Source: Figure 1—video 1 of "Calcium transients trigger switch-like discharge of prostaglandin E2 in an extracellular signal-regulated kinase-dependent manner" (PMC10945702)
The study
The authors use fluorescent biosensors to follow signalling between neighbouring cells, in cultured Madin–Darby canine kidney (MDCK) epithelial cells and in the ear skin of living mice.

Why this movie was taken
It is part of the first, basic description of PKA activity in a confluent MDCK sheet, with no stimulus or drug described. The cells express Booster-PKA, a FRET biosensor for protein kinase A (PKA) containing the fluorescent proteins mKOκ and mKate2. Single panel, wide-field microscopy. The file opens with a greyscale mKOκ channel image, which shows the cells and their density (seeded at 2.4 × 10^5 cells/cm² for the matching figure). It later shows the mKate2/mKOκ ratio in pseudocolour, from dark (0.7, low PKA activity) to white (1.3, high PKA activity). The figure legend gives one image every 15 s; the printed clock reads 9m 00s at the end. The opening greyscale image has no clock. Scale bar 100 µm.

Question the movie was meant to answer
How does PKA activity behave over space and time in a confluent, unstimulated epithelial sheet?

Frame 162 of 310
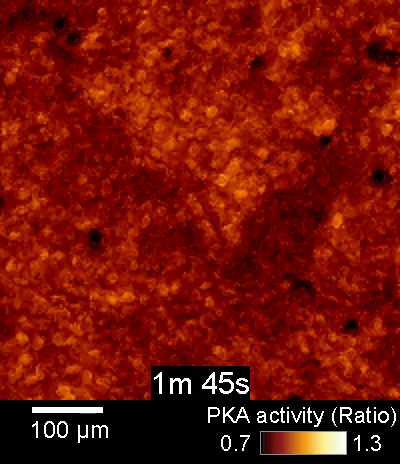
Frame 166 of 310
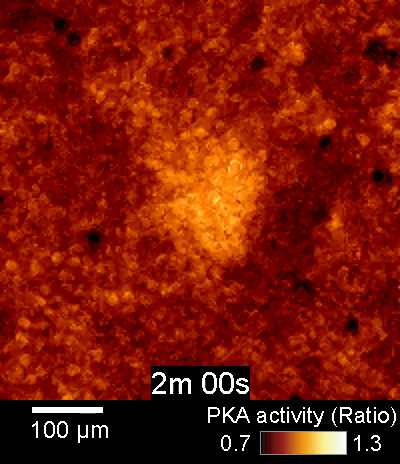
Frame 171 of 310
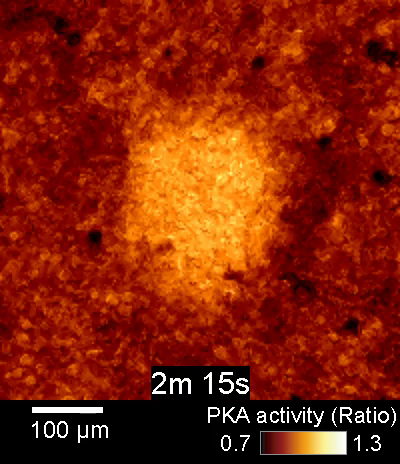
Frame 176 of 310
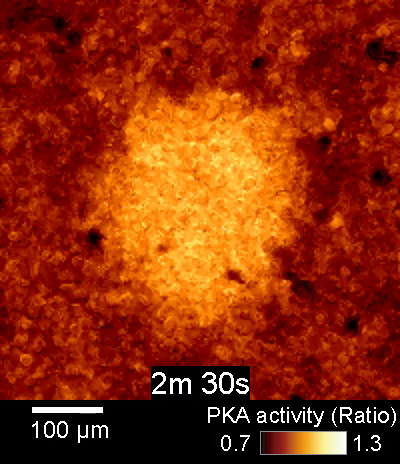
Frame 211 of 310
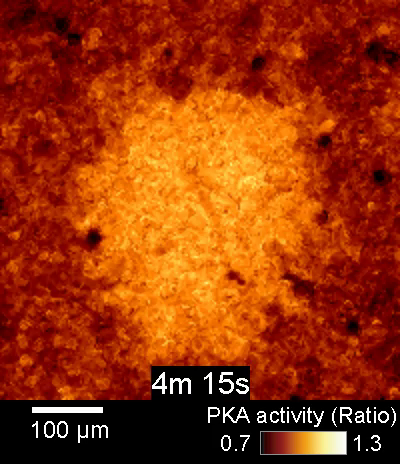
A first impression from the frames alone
An unstimulated sheet switches on PKA in one large, bounded, transient group of neighbours. Seen: after 90 s at baseline, the mKate2/mKOκ ratio rises in neighbouring cells at 1m 45s. It spreads outward in all directions and stops by about 3m 15s, while distant cells stay basal. Established: a Gs-coupled ligand raises cAMP and PKA, and in separate MDCK experiments a stimulated cell discharged prostaglandin E2 and activated PKA radially (PMC11496778). Inference: one cell briefly released a diffusible ligand here. With no added stimulus, a response shared by probably 200–300 cells suggests that single cells can set the cAMP state of a whole neighbourhood.

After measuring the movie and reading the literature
One cell patch briefly switches on PKA
In an untreated kidney-cell sheet, one patch of very roughly 200-300 neighbouring cells turned on the enzyme PKA within about a minute and a half and faded over several minutes; this is the event the source paper itself names, measures and traces, in other experiments, to prostaglandin E2 released by one cell.

What this movie cannot test comes first: it has no calcium channel, no drug and one event, so cause and source cell are inferred from the paper's other experiments.

What is seen is solid. In this untreated MDCK sheet PKA activity is flat for 90 s, rises in one small focus at 1m 45s and spreads outward. Core ratio goes from 0.80 to about 1.03, more than 50 times the smoothed baseline noise, while cells at the left and top edges change by less than 1%. Equivalent diameter reaches 186 um at 2m 00s and 398 um at 3m 15s, then stops growing; the signal fades with a time constant of about 200 s. Drift is about a pixel or less. Nuclei inside number 140-215 by threshold, an undercount, and area times seeded density gives about 300, so the reader's 200-300 cells is reasonable only for the widest footprint. The suggested start in sparse cells fails: local density there is average.

Similar patches appear in 4 of 4 other movies: one event in each of two MDCK movies and several in mouse ear. In ear skin no patch of comparable size was found in frames from 20 min after MEK inhibitor, using a measure that finds the earlier ones. In the calcium movie a hot cell sits at the later centre, starting about 20 s before PKA rises. Against a simple trigger, only 1 of 4 hot calcium sites produced a patch.

The interpretation, one cell briefly releasing a ligand that raises cAMP, is supported by the paper: EP2+EP4 and COX inhibitors abolish events and apyrase does not, a cAMP sensor shows the same spread, BAPTA suppresses it, and knockouts remove or nearly remove it. ATP from wounded cells, which raises cAMP in MDCK neighbours, is therefore unlikely; gap junctions were not tested in anything I read.

None of this is new. The movie illustrates the paper's central discovery, with its radius curve in Figure 1B. Most proposed tests are already in its figures; a gap-junction block and a phosphorylation-dead sensor I did not find. My larger radius reflects threshold and normalisation: above 1.25 I get 112 um against about 100 um plotted, with a different baseline. A companion paper gives about 400 um mean event size in MDCK. The uneven footprint is the only loose end, from one event with a masked edge. Correct, already fully reported, so scored low.

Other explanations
1) ATP from a damaged or wounded cell: wounding MDCK cells raises neighbour cAMP through purinergic signalling; but apyrase left frequency unchanged in 3 experiments. Not tested in this movie. About 3%. 2) Gap-junction spread of cAMP or calcium: untested; I found no gap-junction experiment in the passages read. Loss of reporter EP2/4 removes induced events, so junctions alone are not enough. About 2%. 3) Artefact (drift, focus, scaling, bleaching): drift about 1 px or less, distant cells stable, local graded growth; PKA inhibitor nearly removes events. Raw mKate2 and a phosphorylation-dead sensor were not available. About 2%. 4) Several cells firing together (overlaps the main reading): one focus at 105 s argues against it, but 15 s sampling cannot exclude it. About 5-10%.

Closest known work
PMC10945702 (source, opened): same movie, event and interpretation, plus the tests; nothing of substance is left as new. PMC11496778 (opened, passages): induced PGE2 discharge, mean MDCK event size about 400 um, radial shape attributed to basolateral confinement; differs in that the producer is stimulated. PMC5769656 (opened, passages): wounded MDCK cells raise cAMP in neighbours through ATP; differs in trigger and ligand. PMC7078805 (search summary only): COX-2/PGE2/EP2 in MDCK cell competition; no PKA wave in the summary.

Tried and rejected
A colour-bar inversion that included label text, corrected in a check. Whole-field registration gave a false 130 px shift during the event; an event-free strip gives about 1 px. Low density as a preferred start site: not supported. My first estimate that calcium precedes PKA by 20-40 s was too long: about 20 s from calcium onset and 6-10 s from its peak. Blob counts in the skin movies also pick up arrowheads and noise, so they were used only for patch size, and arrow-marked sites were counted by eye. Exact cell count abandoned.

